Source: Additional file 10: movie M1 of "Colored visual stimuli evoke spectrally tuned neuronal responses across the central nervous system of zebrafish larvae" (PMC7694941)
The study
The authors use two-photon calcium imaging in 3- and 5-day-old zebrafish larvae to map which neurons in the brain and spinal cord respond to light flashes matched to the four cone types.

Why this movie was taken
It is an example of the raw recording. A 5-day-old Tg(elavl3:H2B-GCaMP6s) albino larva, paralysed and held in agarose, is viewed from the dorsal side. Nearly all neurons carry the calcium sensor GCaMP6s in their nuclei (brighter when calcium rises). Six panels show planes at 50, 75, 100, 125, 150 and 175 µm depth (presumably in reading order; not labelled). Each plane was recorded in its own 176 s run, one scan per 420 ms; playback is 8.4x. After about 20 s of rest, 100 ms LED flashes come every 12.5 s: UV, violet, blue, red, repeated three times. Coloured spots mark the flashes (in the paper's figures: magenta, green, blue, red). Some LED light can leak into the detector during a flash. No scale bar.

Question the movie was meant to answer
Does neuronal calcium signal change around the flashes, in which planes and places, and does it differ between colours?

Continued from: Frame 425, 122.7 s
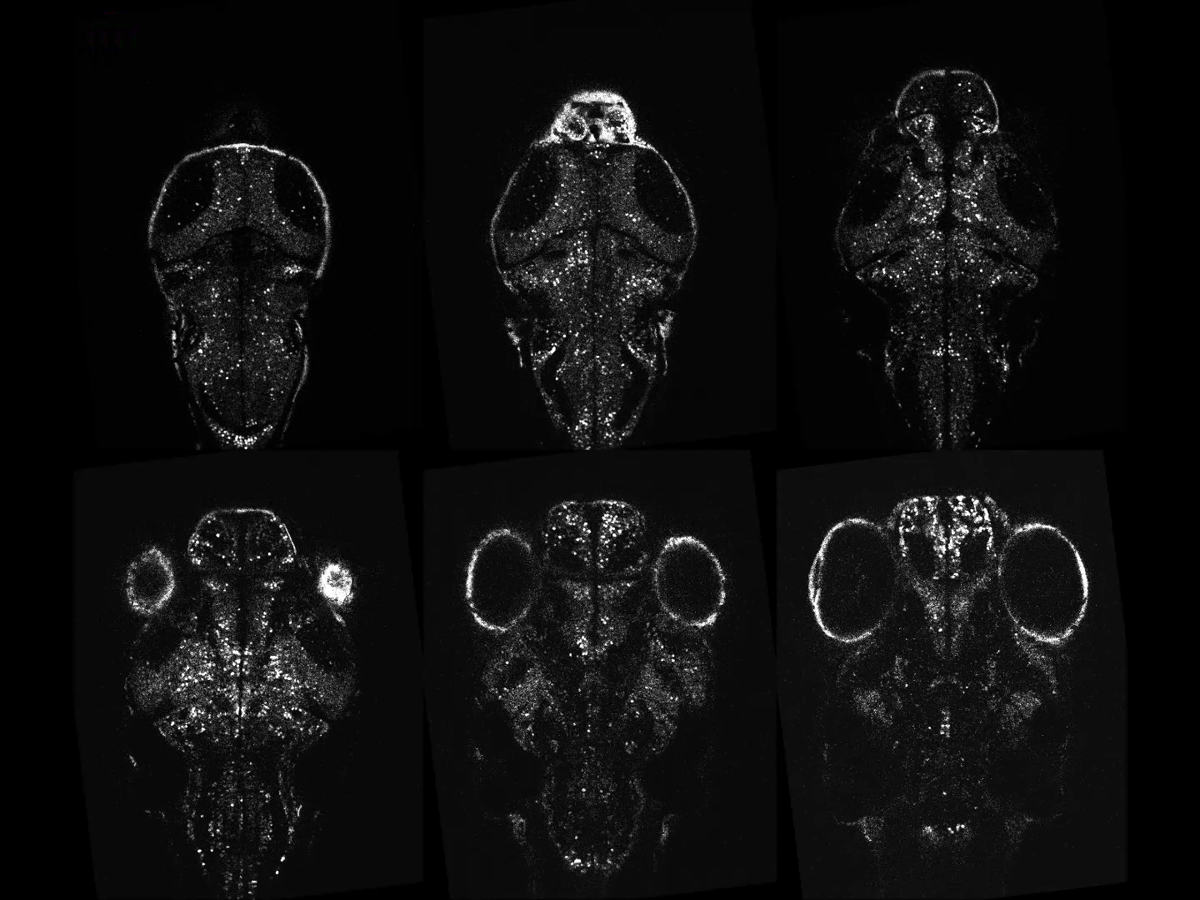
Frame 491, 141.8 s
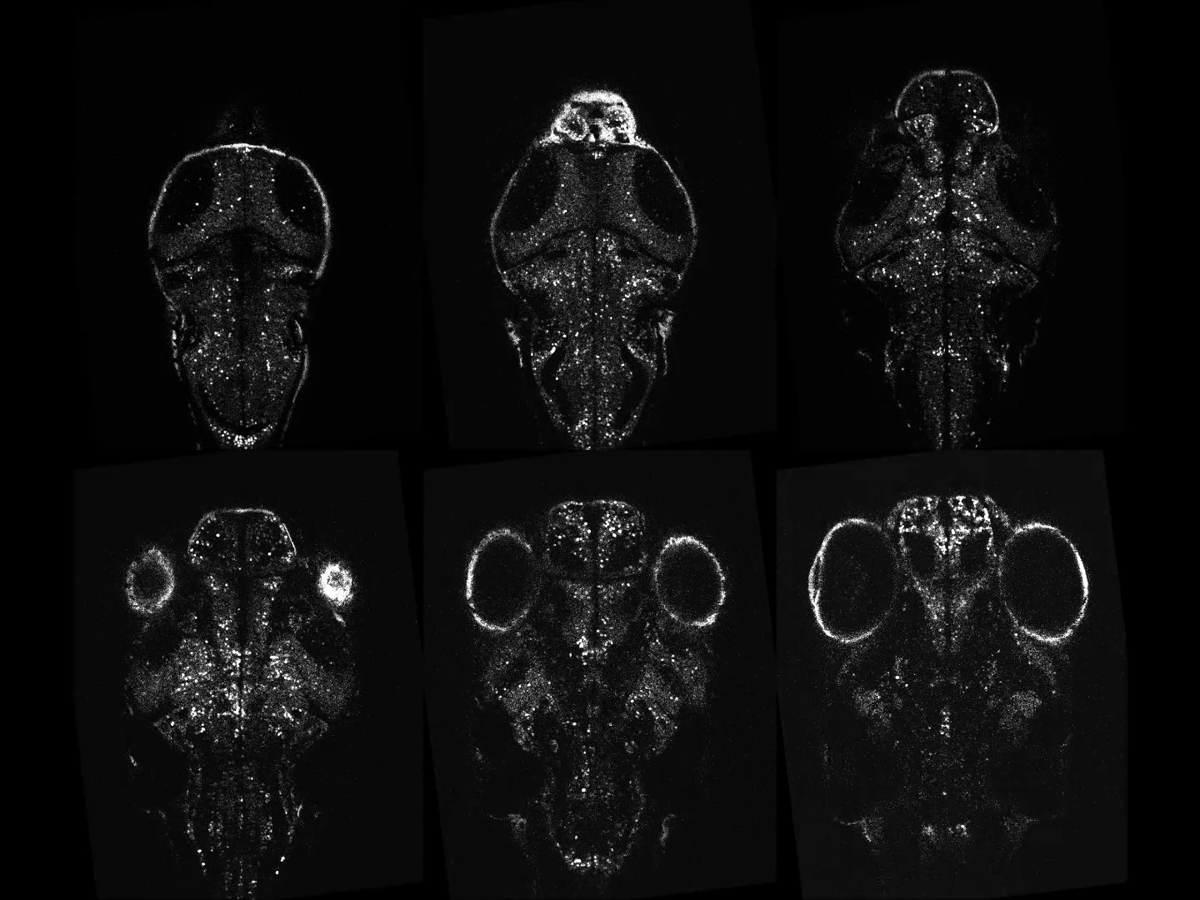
The anterior hindbrain changes sides once more, within a second of a violet flash. At 75 µm the left column sags by 128 s, partly recovers, and is still dominant when violet arrives at 134.7 s. The right column then leaves baseline at once, reaches about 1.4 times baseline by 136.6 s and 1.56 by 139 s, and the left column fades to rest. The previous violet flash, at 84.4 s, was followed by the same right-hand takeover. This fits flash entrainment of a pair of mutually inhibiting populations, known in other larvae [PMC5608914]; whether violet matters or only the circuit's readiness cannot be told from two events. Right lateral cerebellar nuclei peak near 131 s, while the opposite column is active.

The third UV flash, just before this interval, raises the tectum 7–8% at 75 and 100 µm, and the left habenula about 8%, repeating its earlier effect. At 50 µm, caudal hindbrain nuclei beside the midline fire after UV and more strongly after violet. The tectum rises only 2–4% to violet.

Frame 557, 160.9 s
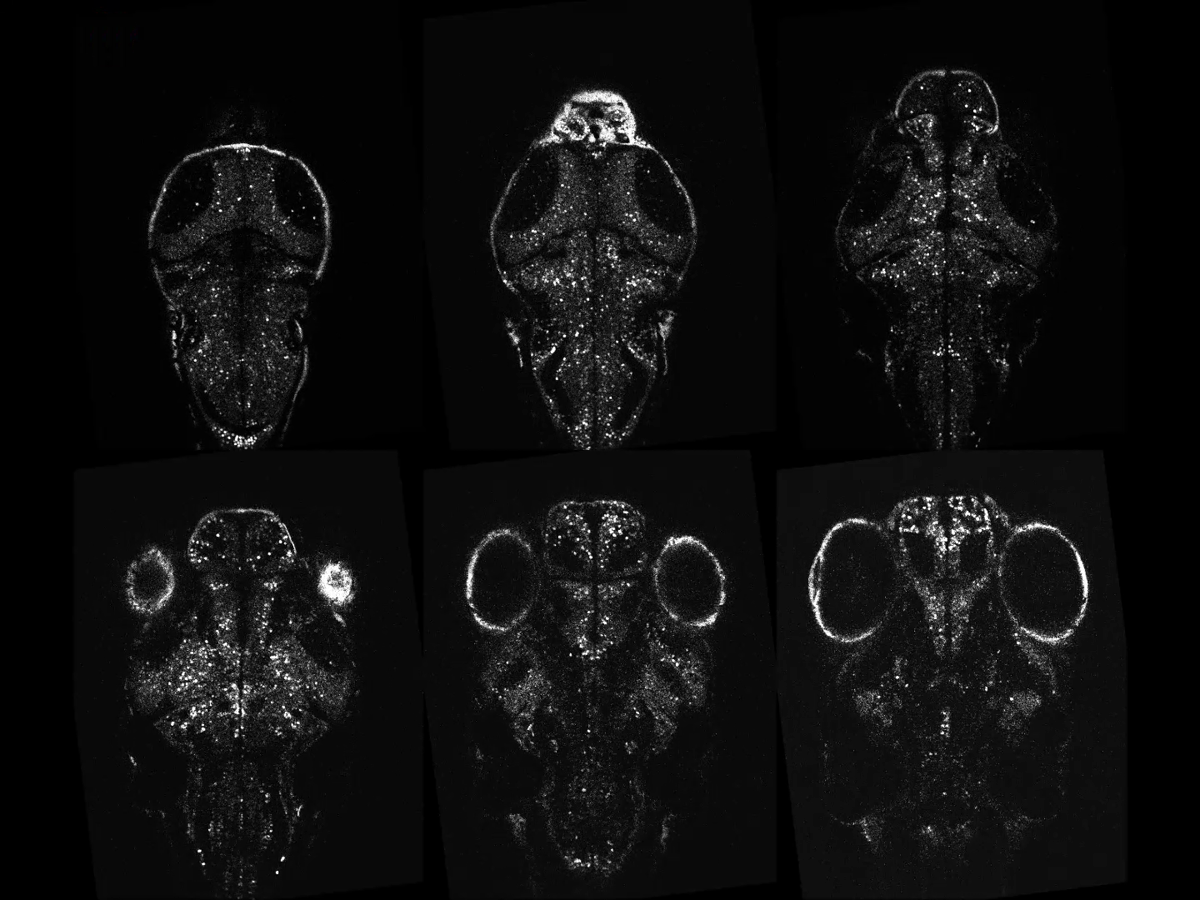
The anterior hindbrain holds its new right-sided state while the third blue flash, at 147 s, drives the visual areas and the dorsal hindbrain. At 75 µm the right column stays well above its partner to 160.9 s, dipping near 155 s and recovering. At 50 µm, cerebellar and hindbrain nuclei on both sides rise about 17% after blue, peak near 149 s and return by about 157 s. This is among the largest events in that plane, yet blue did little there on the two earlier trials, so the response depends on the circuit's state as much as on light.

The tectum is steadier: it gains about 4% at 75 µm and 7–9% at 100 and 125 µm, as with the earlier blue flashes. At 150 µm, hindbrain nuclei and some forebrain nuclei were already bright at about 142–146 s, before blue, and then dim. The one-sided ventral group at 175 µm shows a modest rise near 153 s with no UV flash. Red falls at 159.6 s, and tectal signal is already rising at 160.9 s.

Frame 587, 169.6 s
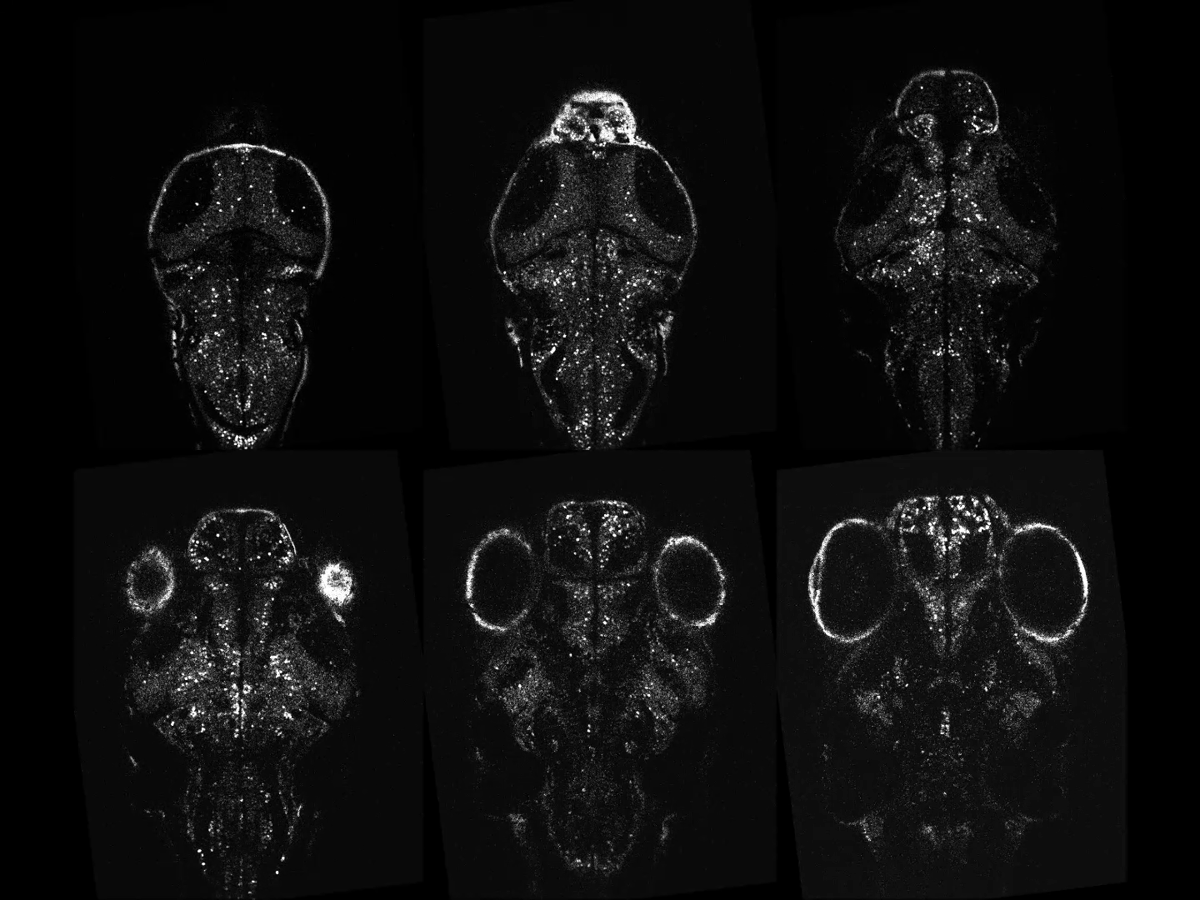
The visual pathway responds to the third red flash and relaxes, and hindbrain groups then build activity on their own schedules. The tectum rises 6–9% across 75–125 µm soon after the flash at 159.6 s and is back at rest by 169.6 s, so this shared response repeats for red. At 75 µm the left hindbrain rows peak near 164 s while the right anterior hindbrain column stays active and weakens slightly, keeping the crossed pattern without a switch.

At 50 µm, caudal nuclei flanking the midline brighten a little by 162–165 s and then much more, still climbing at 169.6 s, about 10 s after the light. The same cells fired after violet near 38 s and 136 s, after blue near 149 s, and from 50 to 58 s when no new flash had come, so they follow no single colour; fictive motor commands are a likely cause. At 100 µm the left anterior hindbrain group begins to brighten from about 168 s, too late to be a direct response. Forebrain nuclei change little.

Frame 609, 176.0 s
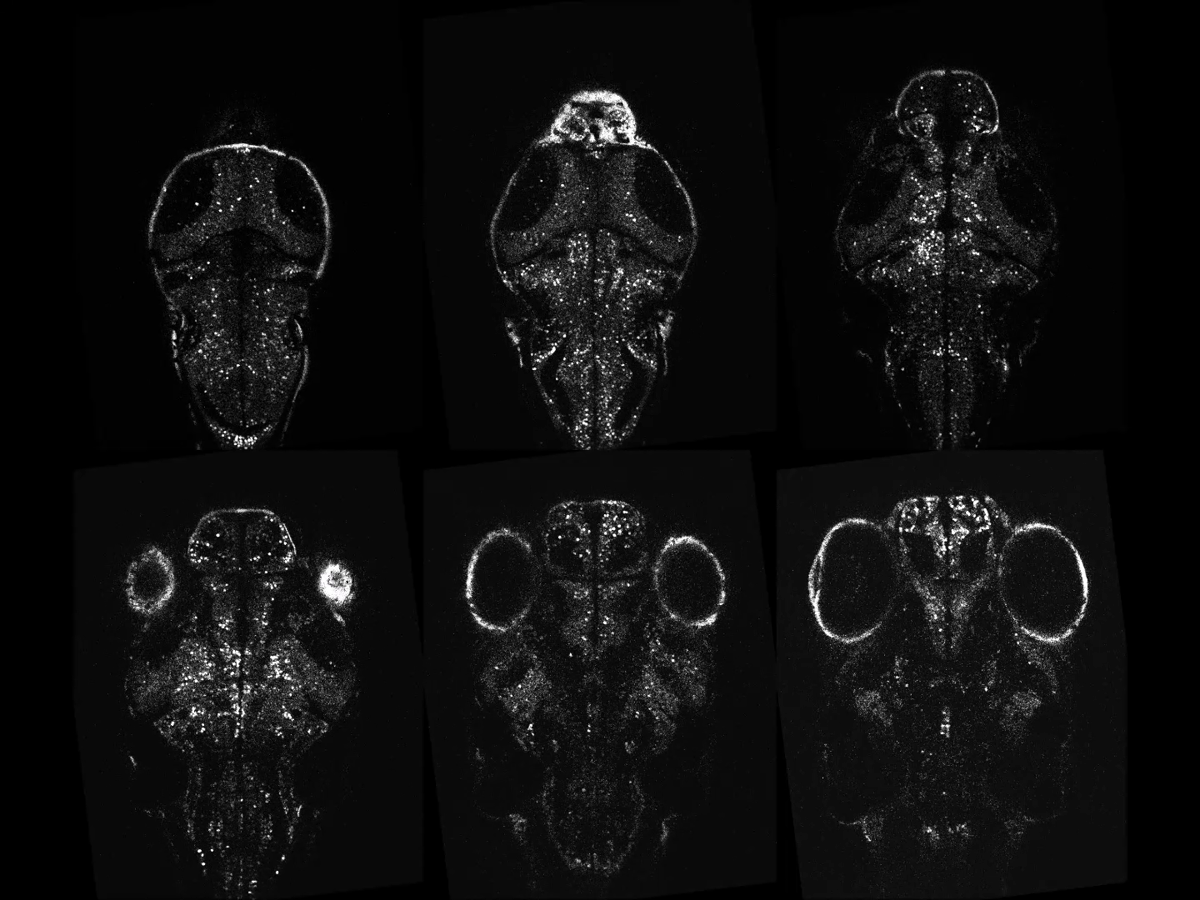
The anterior hindbrain and part of the cerebellum change state with no flash to drive them, while the visual areas stay quiet. At 75 µm the left column rises from rest to about 1.45 times baseline, starting near 171 s, as the right column fades. Hindbrain rows on the right and caudal hindbrain nuclei brighten with it, much as in the bout after the first red flash. At 100 µm the left anterior hindbrain group nearly doubles over its baseline and peaks near 173 s. At 50 µm the caudal midline nuclei peak near 170 s and fade. Cerebellar nuclei at 125 µm recover modestly.

The last flash was red at 159.6 s, so this interval works as an unplanned blank trial. The tectum at 75 µm varies by only about 1% here, whereas it rose after every flash; its responses therefore report light, while hindbrain bouts and side switches can arise without it. Light may still set their timing. Forebrain nuclei hold steady.

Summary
Each flash reached the brain of this larva through its visual pathway. GCaMP6s signal rose after all twelve flashes in the tectum, the thalamic and pretectal region and one habenula, peaked 2–3 s later and decayed over 5–8 s. On this small, reliable response rode larger hindbrain activity. Two anterior hindbrain populations, left and right of the midline, took turns: at 75 µm they switched from right to left at about 12–21 s, before any flash, to right after violet at 84 s, to left after red at 109 s, to right after violet at 135 s, and began to return left at 171–176 s without a flash. More lateral hindbrain or cerebellar cells often fired on the opposite side. Recurrent excitation within each side and inhibition between them probably maintain such states, while flashes may set when they flip. Bouts of caudal hindbrain activity at 50 and 75 µm followed some flashes but also occurred alone. Forebrain nuclei had slow rises of their own, notably near 97 s at 125 µm. Eye rims stayed steady. Timings across planes come from separate runs.

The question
Yes, calcium changes around the flashes, most reliably in the tectum at 50–125 µm, the thalamic and pretectal region at 100–125 µm and the left habenula at 75 µm, by roughly 3–16%. About 13% of detected nuclei rose consistently, against 2% at matched times between flashes. The 150 and 175 µm planes respond less. Hindbrain and cerebellar changes are larger but vary between trials: the 75 µm burst after blue (46.6 s) and the bout after red (59 s) did not repeat in full, and a similar bout came with no flash at 172–176 s.

Colours do differ. In the tectum at 75–125 µm violet was weaker than red in all three repeats. UV gave the largest mean response at 75 and 100 µm, and red at 125 µm; pretectal clusters responded more evenly to all four colours. Small sets of cells, mainly tectal, that preferred UV or red on two repeats kept that preference on the third. With one larva, three repeats in a fixed order and LED strengths that may not match, these differences cannot be assigned to cone types.

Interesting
1. Flashes seem to nudge the left-right oscillator. At 75 µm all three switches during the flash series began within about 2 s of a flash. In other larvae 100 ms flashes reinforce the side that is active or about to be, and entrain its rhythm [PMC5608914]. The alternation is certain and its identity as the turning region [PMC4841782] likely; the role of light is only suggested, since two switches came without a flash. Randomly timed flashes with fictive motor recordings would test it.

2. Only one habenula responds, on the left if the view is not mirrored. The left dorsal habenula's light response depends mainly on the eyes [PMC3969106] and is relayed by a thalamic nucleus [PMC5670518]. This is fairly certain here; eye removal or thalamic lesion in the same recording would test the route.

3. About eleven ventral hindbrain nuclei at 175 µm fire together on one side, peaking near 32 s and again, more weakly, near 76 s, each time after UV; smaller rises came without UV near 6 and 153 s. They could be premotor, abducens or inferior olive cells. More UV and blank trials with eye-nerve recording would help.

4. Midbrain activity is high for the first seconds of scanning and then falls, especially in cells that later respond to flashes. This supports a visual response to scan onset; varying laser power and testing blind larvae would check it.

